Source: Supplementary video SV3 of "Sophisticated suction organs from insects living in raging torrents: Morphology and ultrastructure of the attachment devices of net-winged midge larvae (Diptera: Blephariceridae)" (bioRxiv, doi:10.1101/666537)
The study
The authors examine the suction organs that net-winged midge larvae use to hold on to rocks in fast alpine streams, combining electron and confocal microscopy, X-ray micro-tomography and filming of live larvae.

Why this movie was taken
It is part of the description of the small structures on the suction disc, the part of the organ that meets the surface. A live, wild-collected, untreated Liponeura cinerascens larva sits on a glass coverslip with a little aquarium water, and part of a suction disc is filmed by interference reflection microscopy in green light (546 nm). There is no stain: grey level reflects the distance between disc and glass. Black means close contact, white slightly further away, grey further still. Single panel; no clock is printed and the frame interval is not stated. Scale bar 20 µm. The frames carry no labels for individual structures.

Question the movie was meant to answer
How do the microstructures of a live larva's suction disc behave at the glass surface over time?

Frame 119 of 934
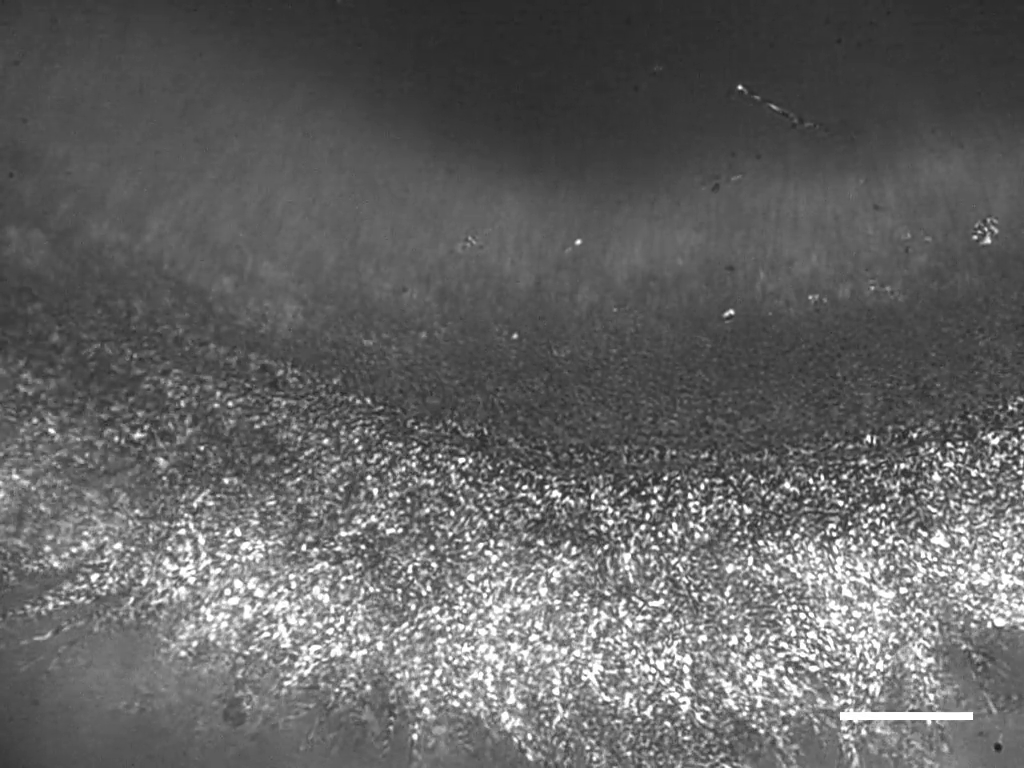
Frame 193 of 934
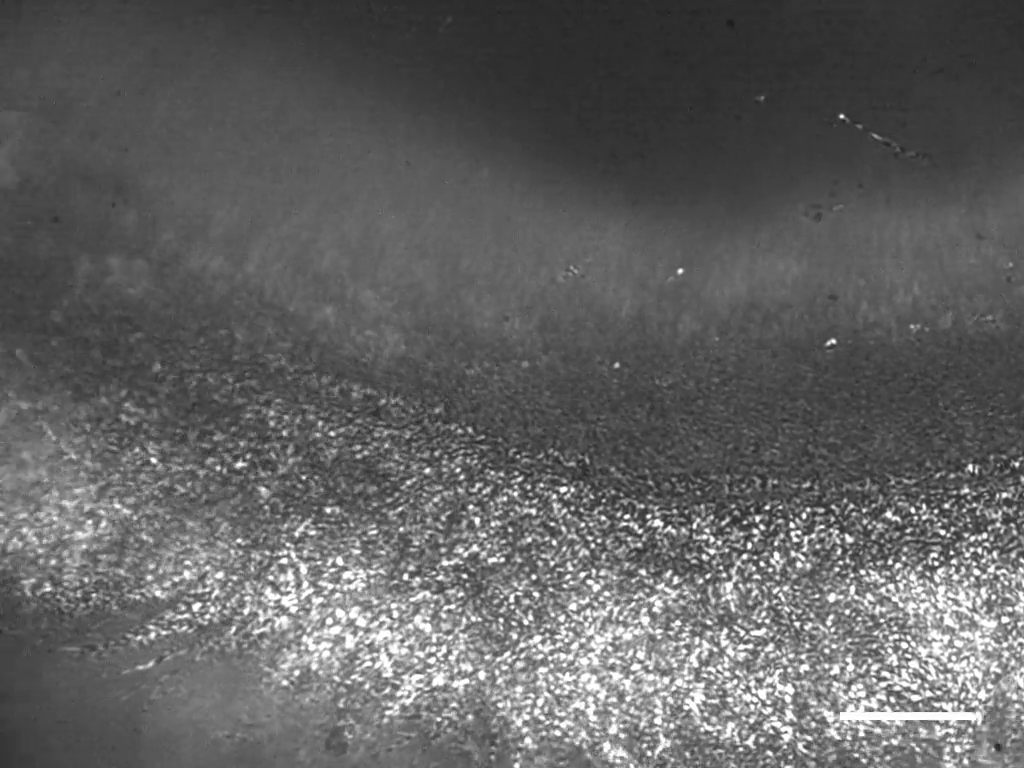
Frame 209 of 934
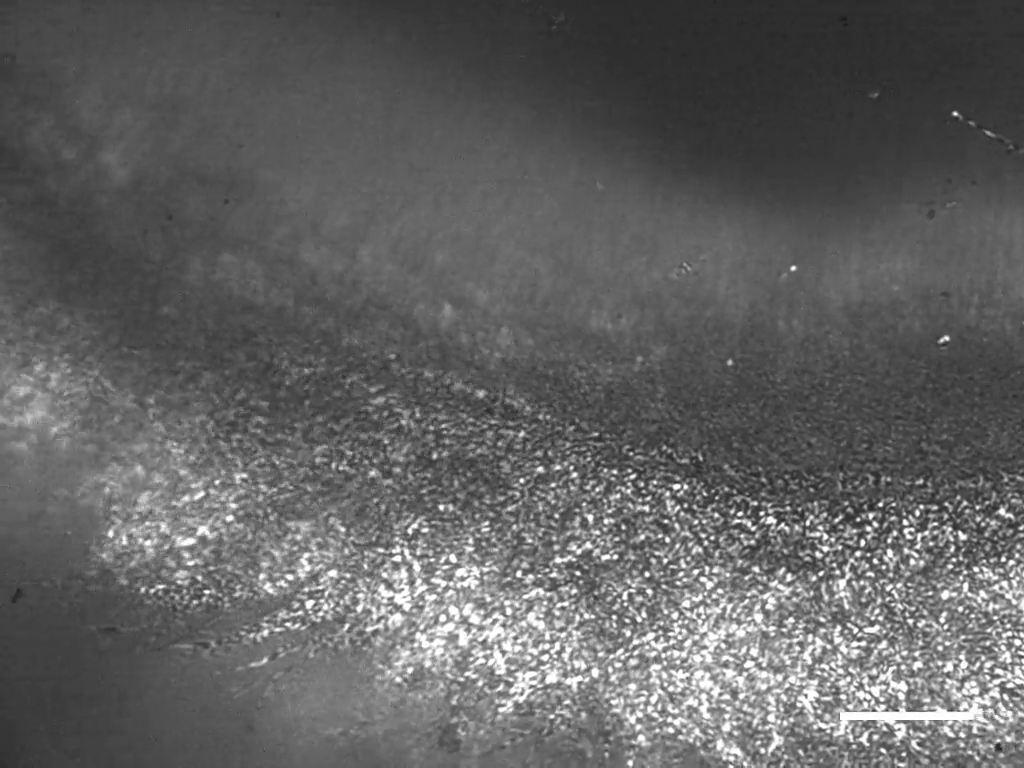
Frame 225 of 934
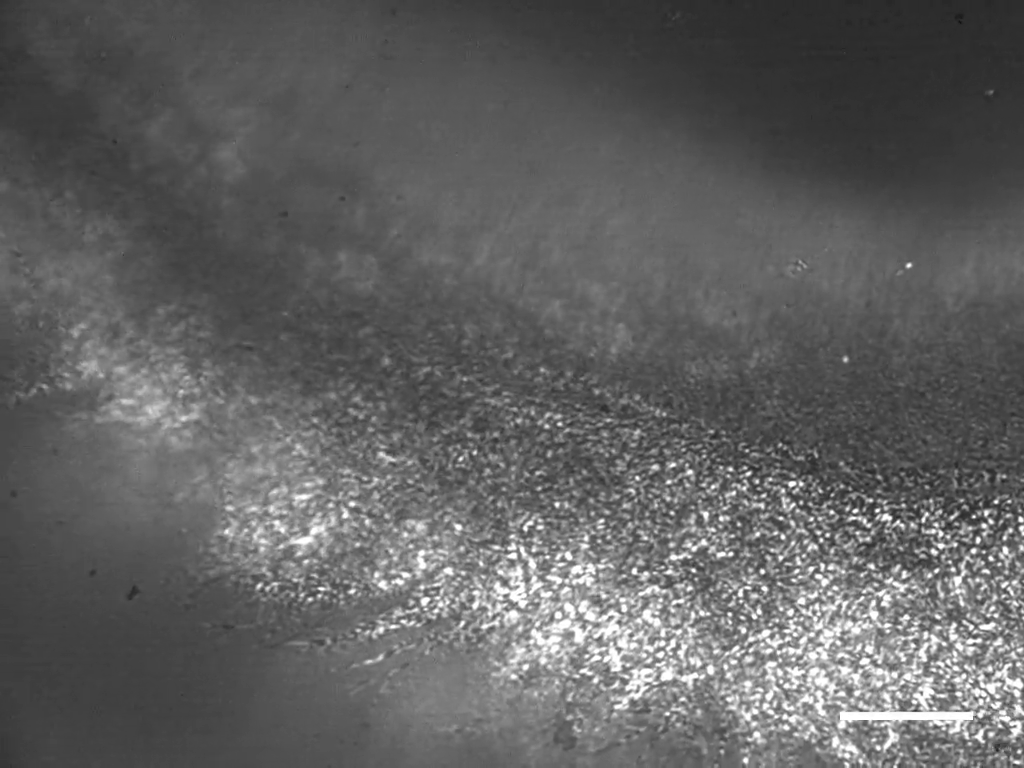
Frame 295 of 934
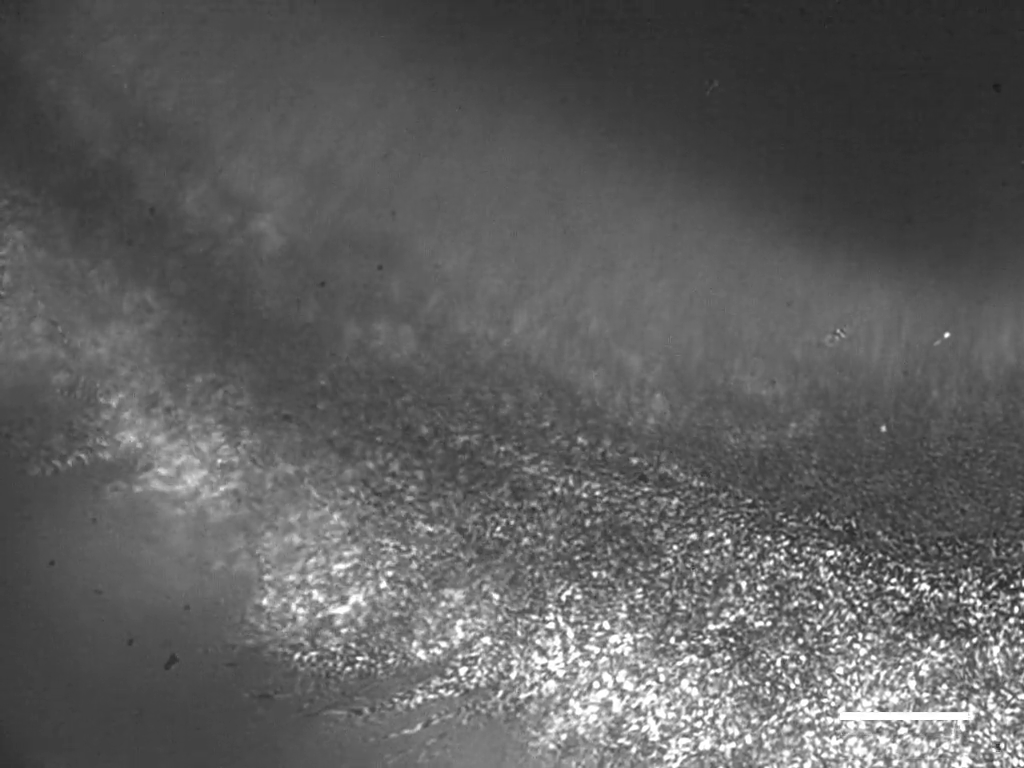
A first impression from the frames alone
A clock-like internal pulse reaches the contact face of an attached suction disc. Seen: abrupt local rearrangements of contact near frames 54, 117, 181, 245, 308, 372, 560, 687, 750, 813 and 875. All intervals are about 62-64 frames or whole multiples of that, and the missing beats fall during stage moves. Several occur with the glass at rest while particles on the glass and dense neighbouring contacts stay still. The same phase holds in widely separated sectors, so one source probably drives the whole disc. Inference: a heartbeat pushing body fluid is the best guess; regular contraction of piston or disc muscles is the alternative. The background does not predict any rhythm in a passively holding disc, and if it is real, the seal must tolerate a repeated load.

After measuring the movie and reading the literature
A steady internal beat shakes the attached sucker
While one net-winged midge larva holds on to glass, the looser parts of its sucker's contact face jerk and slowly creep back on a steady beat (12 of 14 expected beats found without prompting), and one larva of a second species shows a similar beat at its own tempo; what drives it is unknown.

What drives this beat was not tested: no heart or muscle is in view, frame times are missing, and each species is one larva. What can be shown is that the beat exists.

A net-winged midge larva resting on glass seems to hold its sucker still. In SV3 the looser parts of the contact face jerk, creep back, and jerk again. After removing stage travel, 12 of 14 expected beats were found without prompting and two more, during stage moves, only weakly. The mean interval is 63.2 frames with SD 0.98. Three off-beat peaks were also picked, and with all of them kept the rhythm only just passes a conservative phase test.

The motion belongs to the disc. In 9 of 9 beats with the stage at rest, textured areas changed more than in any off-beat frame of the same stretch, while specks in plain areas shared a shift of at most 0.28 px. The fastest textured areas moved 1.4-13 px, up to about 2 um. The rest was not fully still in four later beats. Plain areas also changed slightly at 3 of 9 beats, and blockiness has a modest component near 66 frames, but a codec cause fits poorly with displacement that lasts several frames and then slowly reverses.

A similar beat appears in 1 of 4 other movies: SV2, one Liponeura cordata, about 38.5 frames, above a block-shuffled null. It was clear in the middle of that file, absent as a significant period in the first 470 frames, and at twice the period in the last part. SV4, SV5 and SV6 did not show it, as weak negatives.

An internal rhythmic source is likely, by inference. A heart pulse (about 40%) and rhythmic muscle (about 38%) are nearly level. Steady timing favours a heart, as does spreading displacement around an anchored band. A common jerk direction on the left flank and the organ's large muscles favour a tug. Rate does not settle it: a later paper used 30 frames per second, giving 28 beats per minute, but time stamps in Fig 6 suggest about 10-13 for SV5, giving only about 10-12, slow for a heart.

The preprint already reports pulsing in this movie and suggests water flow. Figures 2, 3, 4 and 6 and the supplement do not plot it. New are the regular period, the jerk-and-return shape, the shared phase and the likely repeat in SV2. Body-fluid pumping is known in insects; in mosquitoes it comes in bouts. Filming the dorsal vessel and disc together would decide.

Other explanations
(a) Rhythmic piston, cuff, fold or body-wall muscle: about 38%. For: large muscles insert on the organ (Fig 2); fast jerk with slow return; common direction on the left flank; SV2 beat is clearest round the central opening; a slow rate would fit. Against: needs its own regular pacemaker; no muscle seen. (b) Gut or other visceral rhythm: about 10%, no evidence either way. (c) Water flowing in and out of the contact zone, the authors' suggestion: may be how tips move, but does not itself set a clock; about 7% as prime cause. (d) Codec or looped footage: about 2%. Against it: multi-frame local displacement that slowly reverses, 9 of 9 at-rest beats far stronger in textured than blank areas, periods not copied. For it: blockiness has a modest component at 65.7 frames (4.4 times mean power, several others stronger), and blank-area change rose at 3 of 9 beats. (e) Stage or camera jolt: about 1%, joint speck shift at most 0.28 px. (f) External vibration or pump: about 2%; periods differ between films, but their frame rates are unknown.

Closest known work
Nearest is the source preprint 10.1101/666537 (opened in passages): same pulsing, same movie; it suggests water flow. Left as new: the regular period, the jerk-and-return shape, common phase at different disc positions, and a similar beat in its SV2. PMC8565926 (opened, keyword passages): same group, Hapalothrix lugubris under IRM at 30 frames per second; no match for 'puls' or 'heart'. PMC2944847 (opened, keyword passages): adult Anopheles abdominal contractions drive haemolymph, but in bouts filling 45% of the time; its references list Slama's papers on extracardiac pulsations (titles only). PMC7286893 (not opened): Blepharicera suckers. Searches 19, 20, 26, 32-35 and 38 returned nothing closer. The peer-reviewed version of the preprint was not found.

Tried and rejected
Raw frame differencing missed beats during stage moves; registration recovered them. Early flow maps gave spurious vectors in textureless areas, so later figures use textured areas. The flank track is discontinuous at beat 117. Change maps in a check for 243, 561, 749 and 811 used baselines overlapping stage moves and are not used. A check crashed midway and a check returned no plot; replaced by 37 and 22. A plain shuffled null for SV2 was too lenient, so a block null was added. Using 30 frames per second as support for a heart was withdrawn after Fig 6. A wave travelling across the disc could not be tested at two-frame sampling.

